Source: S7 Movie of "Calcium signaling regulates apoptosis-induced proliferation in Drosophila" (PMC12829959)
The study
The authors use "undead" tissue, in which ey-Gal4 drives the cell-death gene hid together with p35, a blocker of effector caspases, so cells start apoptosis but do not die and the tissue overgrows. They test whether calcium signalling takes part and which channels might matter.

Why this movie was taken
It shows an ey>hid,p35 (EHP) third-instar larval eye imaginal disc that also expresses UAS-TrpA1 RNAi, to knock down TrpA1, a TRP-family calcium channel. The matching control expresses Luciferase RNAi (S4 Movie). UAS-GCaMP6s reports cytosolic calcium (brighter when calcium rises) in the ey-Gal4 region of the eye disc, anterior to the morphogenetic furrow. The disc is dissected and filmed ex vivo in saline, one confocal layer, single panel. Frames are in false colour, apparently blue for low and green to red for high signal; the paper gives no colour key. Stated timing: 600 frames, 1 s apart, 10 min; about half the file's frames appear to be repeats. No clock or scale bar is visible.

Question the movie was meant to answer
What does cytosolic calcium do over time, and where, in undead eye disc tissue when TrpA1 is knocked down?

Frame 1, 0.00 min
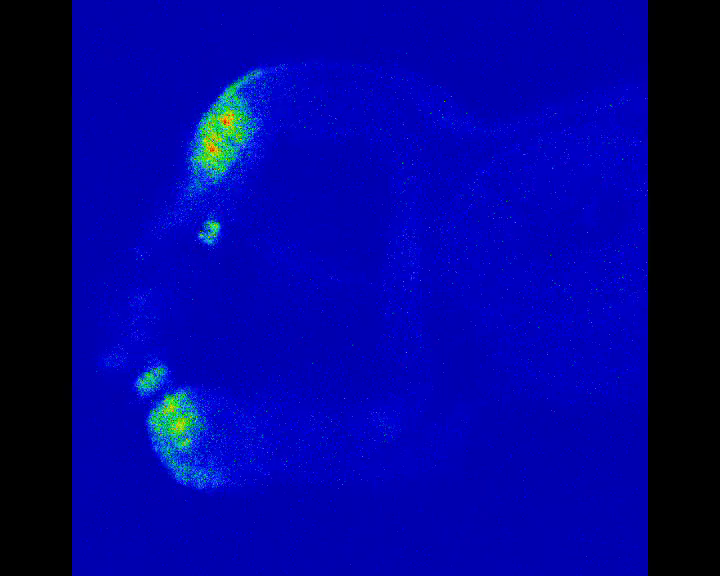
This eye imaginal disc is an epithelial sac whose ey-Gal4 cells are held in an "undead" state. Hid removes the brake on the initiator caspase Dronc, while p35 blocks the effector caspases that would finish the killing. From other work, Dronc that stays active in such cells drives reactive oxygen species (partly through Duox), JNK signalling and mitogen release, so the tissue overgrows [PMC9754590]. Calcium could feed into this loop, since Duox has calcium-binding EF-hands. Epithelial cells normally keep cytosolic calcium low by pumping it into the ER or out of the cell. It rises when ER IP3 receptors or plasma-membrane channels open, and can spread through gap junctions. TrpA1, needed for the calcium response to oxidative stress in fly gut stem cells [PMC5451214], is one candidate entry route, and here it is knocked down.

At the start, GCaMP6s is high in only a few places: two multicellular patches at opposite margins of the disc, and two much smaller clusters, one near each patch. Each patch is uneven inside, with a few hotter foci. The rest of the disc barely exceeds background, so calcium there is probably low or the reporter is weakly expressed. A single frame cannot separate sustained calcium from a passing transient, or from locally strong ey-Gal4 expression; time can expose a transient, but a steady signal would still leave calcium and expression confounded.

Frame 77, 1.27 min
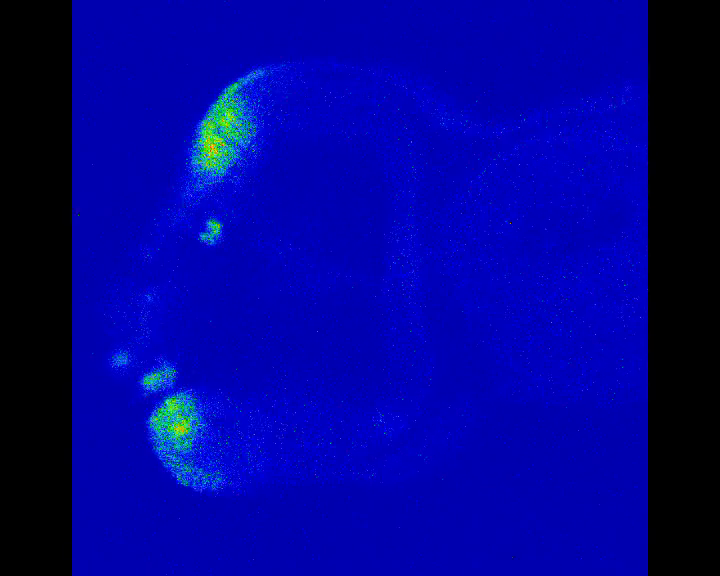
Calcium held steady over this interval: the same two marginal patches and their small neighbouring clusters stay bright for more than a minute, and no flash or intercellular wave crosses the disc. That weakens the passing-transient reading, because single calcium spikes in other imaginal discs typically rise and fall within tens of seconds. These cells are either holding calcium raised, with influx or ER release balancing the pumps, or simply carrying more reporter; steadiness alone cannot say which.

The changes are slow and local. The hotter foci in one large patch soften, which could be slightly falling calcium or bleaching. Beyond the small cluster next to the other patch, a faint spot gradually becomes compact and brighter. Both shift slightly while the large patch stays put, so tissue sliding through the single confocal layer could explain that gain as well as a calcium rise. With TrpA1 knocked down, this disc looks quiet so far, but attributing that to the knockdown needs the Luciferase control.

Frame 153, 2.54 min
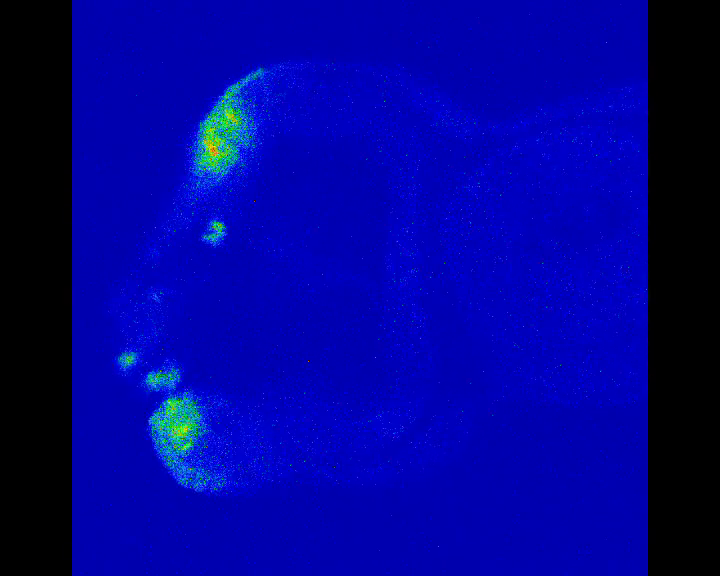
Calcium stays locally steady in most places: after two and a half minutes the same marginal patches and small clusters carry the GCaMP6s signal, and no clear flash or wave recruits the dim cells around them. If the bright cells do hold raised calcium, neither calcium nor IP3 is spreading through gap junctions strongly enough to trigger release in their neighbours. Locally high reporter expression would give equally stable borders.

The large patch whose foci softened earlier keeps one strong focus and regains a little of the other, but the patch as a whole continues to fade slowly, as does the small cluster near it. The opposite patch stays level, so uniform bleaching does not explain the loss; slow movement out of the focal layer or a gradual calcium fall could. The outlying spot continues to brighten and sharpen over more than a minute, without the quick rise and decay of a spike. It and the small clusters shift slightly inward while the large patches barely move, so the margin is probably deforming and carrying those cells into focus, although a slow calcium rise remains possible.

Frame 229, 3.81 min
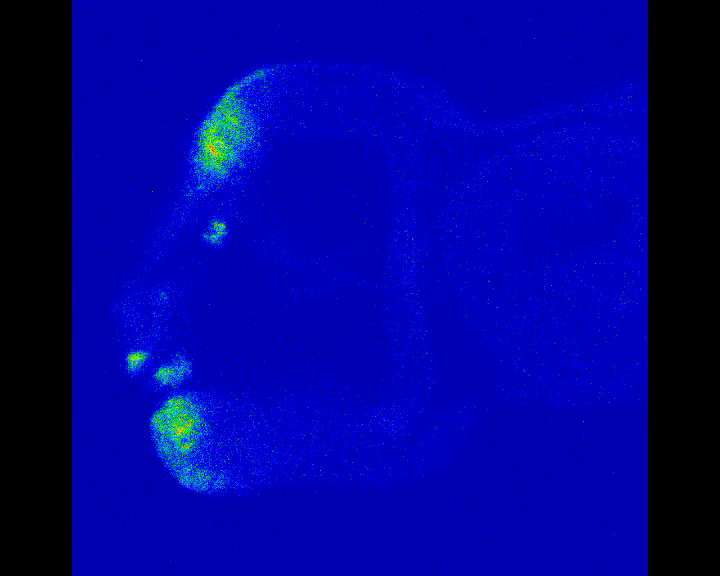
Two small groups of cells in the same marginal patch, the one beside the outlying spot, fired brief calcium transients, the first in this disc. At the patch's outer edge GCaMP6s roughly doubled within a few seconds, peaked near 2.63 min and was back at its starting level by about 2.95. A stronger transient followed at the far tail of the patch: dim at 3.18 min, rising steeply from 3.35, several times brighter and the hottest place in the disc near 3.6, and most of the way back by 3.81. Both rose and were cleared within about 25 to 40 s, too fast and too confined for tissue drift or changing reporter expression.

Each bright area spans only about a twentieth of the disc's width, so a few cells, or one broad peripodial cell, may have fired. Nothing lights up between the two sites, so no visible wave links them. IP3-receptor release from the ER, followed by SERCA reuptake, would fit: wing discs with weakened IP3 receptors show confined bursts of about 44 s instead of long waves [PMC4980486]. Entry through another channel is also possible. If the knockdown is effective, these cells can spike with little TrpA1.

The main body of this patch is otherwise steady, while the opposite patch fades a little further. The outlying spot and adjacent small cluster drift inward and both brighten around 3.0 to 3.3 min; their shared shift supports slow tissue deformation, though a local calcium rise is possible.

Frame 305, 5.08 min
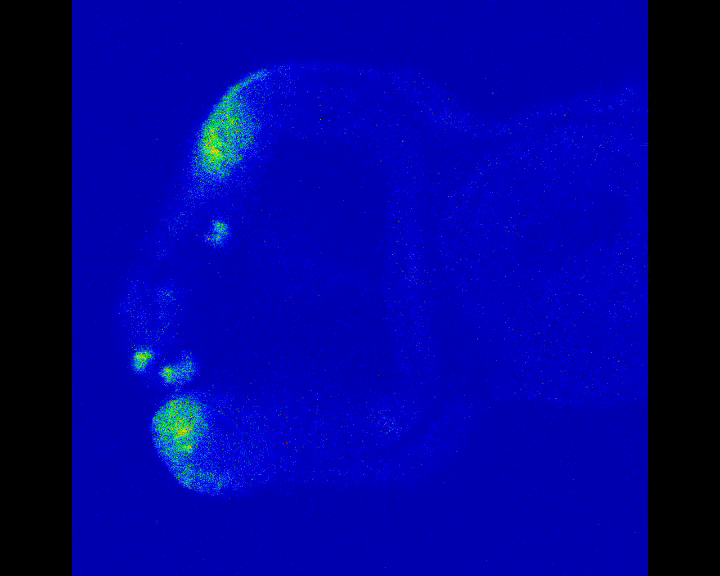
Fast calcium activity stops: for the 75 s or so after the tail spike, no further transient appears. The cells at the tail of the marginal patch settle at their earlier level, the outer edge that fired first stays quiet too, and no neighbour fires in a delayed response. A similar event would have shown up here, so the tail cells are not oscillating with a period of about a minute or less. Their spike may have been a sporadic release, or stores or IP3 receptors may still be recovering.

The patch that fired keeps its borders and central hot focus, fitting either sustained calcium or locally high reporter expression. The opposite patch and its small neighbouring cluster keep fading slowly, which a stable reporter alone would not do; loss of focus or a gradual calcium fall remain possible.

The outlying spot, adjacent cluster and faint margin beside them move inward together, and the small cluster near the other patch shifts slightly too. The spot's earlier brightening has levelled off while its drift continues, which favours movement into focus over a continuing calcium rise. The margin between the patches is probably slowly deforming ex vivo.

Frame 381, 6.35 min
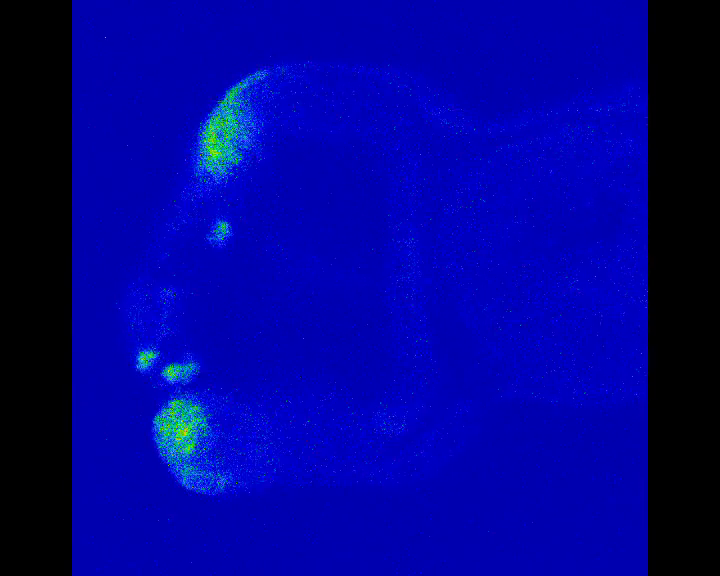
Calcium shows only one faint fluctuation, with no strong spike, no wave and no newly recruited cells. Near 5.4 to 5.5 min one lobe of the small cluster beside the outlying spot brightens by roughly a fifth and largely subsides within about half a minute; that is far weaker than the earlier spikes and could be a small calcium release or a slight movement into focus. The tail of the marginal patch has now stayed quiet for more than two and a half minutes since its spike. That makes regular oscillation on a one- to two-minute cycle unlikely there and favours a sporadic release, although a slower rhythm is still possible.

The patch next to the outlying spot keeps its central hot focus, while the opposite patch loses about a tenth of its signal and the small cluster near it loses more than a quarter. This continues a gradual decline, so a lasting loss, through calcium or focus, now fits better than a passing fluctuation; the steadiness of the first patch argues against uniform bleaching.

The outlying spot and adjacent cluster continue creeping inward, and the spot begins to dim. Continued drift while GCaMP6s falls again points to slow tissue deformation carrying cells through the focal layer, perhaps relaxation after dissection.

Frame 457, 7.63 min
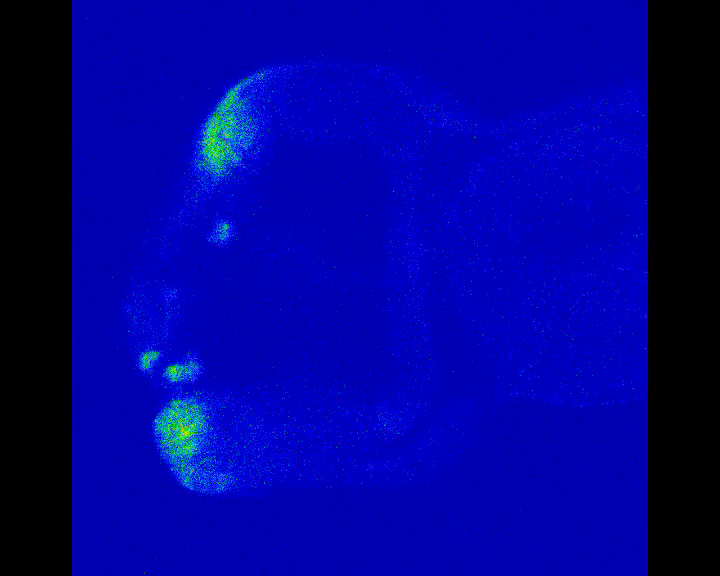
Calcium stays near its steady pattern for another 75 s or so, with no strong spike, wave or newly recruited cells. One compact area inside the fading patch brightens by about a fifth between roughly 6.4 and 6.9 min and then falls back, a weak local event that may be a small calcium release. The tail of the other patch has now been quiet for about four minutes since its one transient, so a sporadic release looks more likely still than a regular rhythm, unless the cycle is longer than that.

The large patch beside the outlying spot keeps its central hot focus and borders. The opposite patch has lost a little more of its hottest signal, and the small cluster near it dims by about a quarter while shifting inward. Movement out of the focal layer could explain both, though a slow fall in calcium remains possible.

The outlying spot and its adjacent cluster still creep inward, and the spot dims again while the cluster holds its brightness. Slow deformation of the margin, moving cells out of focus as it earlier moved them in, probably explains this better than calcium signalling.

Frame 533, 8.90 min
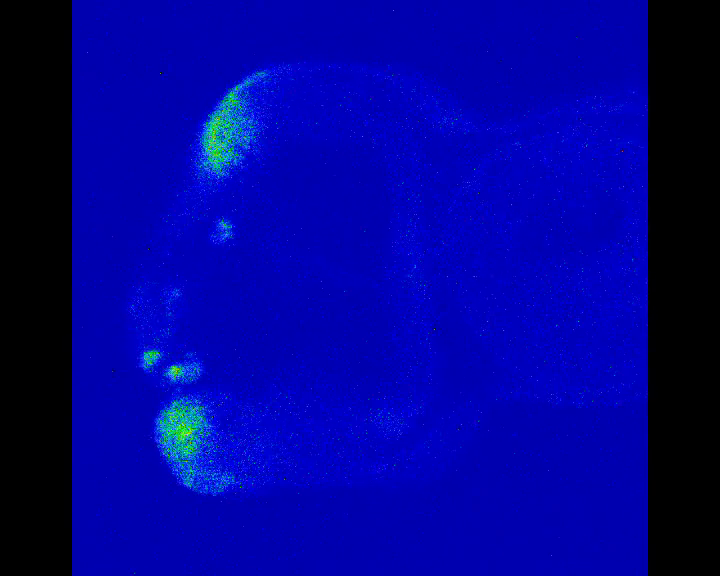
Calcium stays in its steady pattern, with no spike, wave or newly recruited cells. The tail that fired near 3.6 min has shown no second transient for more than five minutes, so any rhythm there would have to be slower than that. The outer edge of the same patch has also stayed silent since its single transient near 2.6 min, so each site has fired once, too few events to estimate a rate.

In the small cluster beside the outlying spot, one lobe keeps a compact hot focus at about twice the brightness of its neighbour, much as in the preceding minutes. If calcium does differ between the lobes, it is not equalising; unequal reporter expression or depth would look the same.

Both large patches keep their borders, but the opposite patch fades slightly further and the small cluster near it loses about a third of its remaining signal. The outlying spot and faint margin still creep slightly inward as the spot dims a little, consistent with slow deformation. Sustained calcium and high reporter expression remain indistinguishable without a calcium-independent marker.

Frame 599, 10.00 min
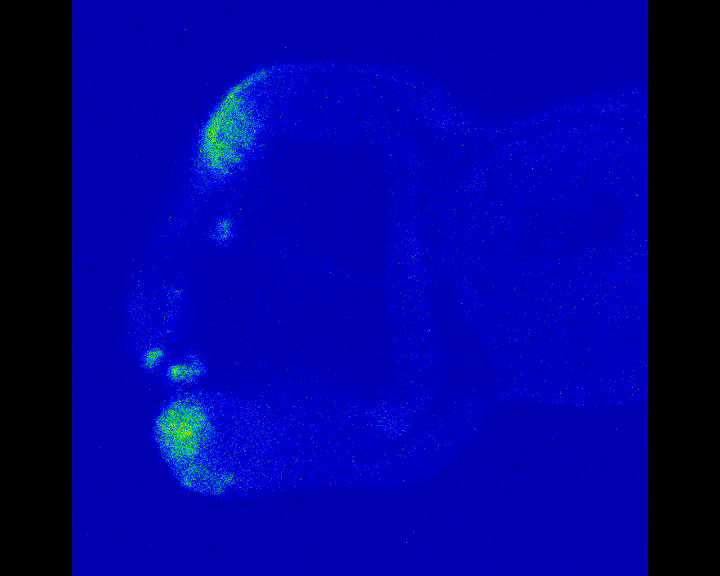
Calcium ends the movie in the same steady pattern, with no spike, wave or newly recruited cells over this last minute or so. The tail of the marginal patch has now stayed quiet for more than six minutes since its transient, and the outer edge of that patch for about seven since its own; these two remain the only clear spikes in ten minutes.

The small cluster's hot lobe stays about twice as bright as its neighbour, so the difference between them has persisted rather than spread or equalised. The fading patch and the small cluster beside it barely dim further. The outlying spot dims again as it creeps slightly inward, consistent with slow margin deformation.

In this focal layer, then, the undead tissue with TrpA1 RNAi shows confined GCaMP6s signal and very little fast signalling. The Luciferase RNAi movie is much busier, with about twenty comparable transients scattered over a larger bright area. That fits TrpA1 supplying calcium for more frequent events, but replicate discs and a check of knockdown are needed to show that TrpA1 loss causes the quiet.

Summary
In these eye disc cells, Hid starts apoptosis while p35 blocks its execution. In other work, the persistent caspase signalling that results drives ROS production and overgrowth [PMC9754590]. Cytosolic calcium reflects entry and ER release balanced against pumping, and TrpA1 is one possible entry route, targeted here by RNAi.

From 0 to 10 min, GCaMP6s stays confined to two marginal patches and small clusters near them, with no intercellular wave. Two clear transients occur, both in the patch beside the outlying spot. At its outer edge the signal roughly doubles, peaks near 2.63 min and is gone by about 2.95. At its tail it rises several-fold, peaks near 3.6 and is almost back by 3.81. Calcium rose and was cleared within about 25 to 40 s each time, without a spreading wave, and neither site fired again. Two much fainter local brightenings follow, near 5.4 and 6.4 to 6.9 min.

An outlying spot brightens until about 4.5 min, then loses about 40% of its peak by the end, drifting inward with its adjacent cluster throughout, probably through tissue deformation. The patch farther from that spot fades gradually from the start, to about half its initial signal, without a sustained recovery.

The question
The movie answers this partly. With TrpA1 RNAi, calcium signal in this layer is mostly local and slow to change: the frames at 0, 2.54, 5.08, 7.63 and 10.00 min share the same bright regions. The whole movie, at its full frame rate, holds two clear spikes, so fast signalling is rare but not absent.

The Luciferase RNAi movie shows 21 transients by the same criterion, over a bright area nearly four times larger, so activity there is higher even per area. A TrpM RNAi movie shows nine over a smaller bright area. One disc of each, with different focal layers and possibly different display scaling, cannot show that TrpA1 loss causes the quiet. That needs replicate discs and proof of knockdown. Nor can GCaMP6s alone separate sustained high calcium from high reporter expression.

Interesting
1. Both spikes stay local. Neighbours may be poorly coupled, or IP3 may be too scarce to spread; in wing discs, weakening IP3 receptors or Innexin 2 leaves confined bursts in place of waves [PMC4980486]. The confinement is fairly certain in this layer, but its cause is not, and two events are little evidence. Innexin RNAi, IP3-receptor RNAi and calcium-free saline, with faster volume imaging and many discs, could separate these explanations.

2. One patch falls to about half and its small neighbouring cluster fades more, while the opposite patch loses only about a tenth. Calcium may be falling regionally, though a focus shift is equally plausible; uniform bleaching fits less well. I am confident of the fading, not its cause. Co-expressing a calcium-independent red protein and imaging stacks would test this, and would also show whether the patches hold raised calcium.

3. The inward drift of the spot and cluster is greatest before about 5 min and then slows; the spot moves roughly three times as far in the first half as in the second. This could be mechanical relaxation after dissection or active contraction. The motion is clear, but its cause is uncertain. Tracking a membrane marker with and without a Rho-kinase inhibitor, in undead and normal discs, would help.

